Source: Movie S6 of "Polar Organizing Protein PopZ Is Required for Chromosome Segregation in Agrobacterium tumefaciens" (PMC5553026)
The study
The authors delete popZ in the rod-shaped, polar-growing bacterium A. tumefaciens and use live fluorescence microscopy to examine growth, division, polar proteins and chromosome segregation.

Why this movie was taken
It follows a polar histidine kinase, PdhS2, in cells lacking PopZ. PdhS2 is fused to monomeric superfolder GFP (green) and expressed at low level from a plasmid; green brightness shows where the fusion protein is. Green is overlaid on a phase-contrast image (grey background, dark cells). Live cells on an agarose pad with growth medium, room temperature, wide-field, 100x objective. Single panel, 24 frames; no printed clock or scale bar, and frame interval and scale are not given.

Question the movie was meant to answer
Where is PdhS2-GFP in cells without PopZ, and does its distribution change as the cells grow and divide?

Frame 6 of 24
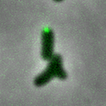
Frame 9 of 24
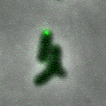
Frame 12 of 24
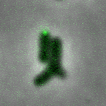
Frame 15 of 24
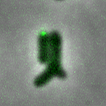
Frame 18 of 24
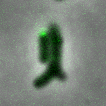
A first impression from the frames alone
The daughter that never releases its PdhS2 cluster is the one that never grows. Seen: the rod keeps a bright PdhS2 focus at its outer pole for all 24 frames and does not measurably lengthen after separation. Over the same frames its forked sibling grows a full arm and divides again. The second unbranched daughter, made from the same arm, loses its outer-pole focus before it separates, so equivalent poles meet opposite fates. Known: PdhS2 is thought to act through DivK on the CtrA pathway, and non-growing siblings are reported in cells lacking PopZ. Inference: the rod may be held at the cell-cycle step before PdhS2 release, either because it inherited too little DNA or because the retained kinase delays restart. The cluster could also be an inert aggregate of fusion protein.

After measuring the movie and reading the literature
Non-growing daughter keeps its polar kinase cluster
In one family of bacteria lacking the organizer protein PopZ, the one newborn cell that stopped growing kept a bright cluster of the signalling protein PdhS2 at its tip for the whole four-hour movie, while two other tips lost theirs around division; DNA was not imaged, but too little inherited DNA is the likeliest reason it stopped.

First, what is missing: one retained focus in one non-growing cell cannot establish a rule. The deciding tests (DNA label in the same cell, many siblings, photobleaching) cannot be run on these files.

Agrobacterium grows from one pole. In wild type, PdhS2 gathers at that pole just before division and leaves once PopZ has moved to the new pole. The question is whether, without PopZ, the daughter that keeps PdhS2 is the one that stalls.

The pixels support the description. The movie is S6, 10 min per frame. After the first division the rod stays at 28-30 px, while the forked sibling's new arm grows from 14 to 52 px and is cut off as a second daughter. The rod's focus is bright in 24 of 24 frames without significant decline. Both other polar foci are lost: the forked cell's between frames 3 and 4, the second daughter's over frames 21-24. Bleaching cannot explain one staying and two going. But the second daughter separates in the last frame, so its later growth is unknown, and its focus onset coincides with the tip returning to focus. Only one cell, the fork, is seen both to lose a focus and to grow.

In wild type, two of three focus episodes ended during the movie, and cells grew for up to about 40 min with a focus present. A focus therefore does not by itself bar growth.

Non-growth is ordinary. The paper reports that 28% of popZ-deleted cells lack a chromosome I centromere and cannot grow, and an independent deletion study marks a daughter that does not elongate. In M1, without any fusion, 5 of 12 objects followed to the end barely changed area. So retained PdhS2 is not needed for non-growth. The likeliest account, by inference, is that DNA loss stopped the rod and PdhS2 stayed because the pole never completed its transition. Against it, the rod is of normal newborn length.

Movie S5 gives a weak hint: one non-growing daughter ends without a PdhS1 focus at its outer pole, while a larger daughter gains one. The rod is dim and showed a brief weak signal at frame 2, so low expression would also explain it.

Chance and a stable aggregate remain open. Phase paleness as a proxy for DNA loss failed its control in M1.

Fig 3F shows this very cell with an arrowhead on the persistent focus at all five times, but the text calls PdhS2 transient and, in the passages read, does not connect retention with non-growth. What is left as new is that single remark, a small and unreplicated lead.

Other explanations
1. Chance or ordinary variability (about 15%): the legend says PdhS2 'sometimes disappears', so retention need not follow growth. With 1 retained and 2 lost foci this cannot be excluded; 1 of 3 wild-type episodes also had not ended when M4 ended, though it was followed for only about 40-60 min.

2. Inert aggregate of fusion protein (about 15%). For: constant brightness and place; plasmid expression, and the authors do not know whether the fusions are fully functional; overproduced Brucella PdhS-mCherry aggregates in E. coli (PMC2957392, abstract only). Against: 2 of 2 other foci in the same family dispersed, and 2 of 3 in wild type. Exchange was not tested.

3. Retained PdhS2 causes the arrest (about 5%). For: timing only. Against: non-growing cells in M1 carry no fusion and others occur in M5 and M7; pdhS2 deletion leaves growth normal, though that does not test gain of function.

4. Imaging artefact: rejected for the rod (stable focus, sharp outline, other foci lost in the same frames). It does affect the onset of the second daughter's focus.

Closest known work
Nearest: PMC5553026, the source paper (opened). Same: this very cell is plotted, and non-growing popZ-deleted cells are explained by DNA loss. Left as new: only the remark that the one non-growing cell in this movie kept PdhS2.

PMC5686542 (opened in passages): independent popZ deletion; Fig 3A caption marks a cell that does not elongate after septation. Same: non-elongating daughter. Differs: no PdhS2 in the passages found.

PMC7003649 (opened in passages): PdhS2 at new poles of mother cells that become the daughters' old poles; proposed to affect motility and attachment without strongly influencing budding. Same: location. Differs: no retention in stalled cells in the passages read.

PMC10790692 (abstract only): in Caulobacter, PodJ degradation releases PleC from the pole as the cell differentiates. Analogous; different species and protein.

PMC2957392 (abstract only): PdhS-mCherry aggregates when overproduced in E. coli; bears on the aggregate rival.

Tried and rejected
Phase density as a stand-in for DNA content: the rod's phase darkness fell from 0.93 (frame 5) to 0.80-0.82 (frames 21-24) while the sibling stayed at 0.94-0.97 except 0.90 at frame 9. Rejected: non-growing objects in M1 did not pale, most darkened; in M7 DAPI-positive objects paled too, under a confounded overlay; and contact with the neighbour changes the rod's halo.

Rod lengths before frame 5 (profile crosses the septum) and the arm value at frame 24 (cell has swung) were dropped. M7 automatic segmentation was too noisy for counts. Merged objects in M5 were replaced by hand-placed pole positions. DivJ in M5 was viewed but not measured.

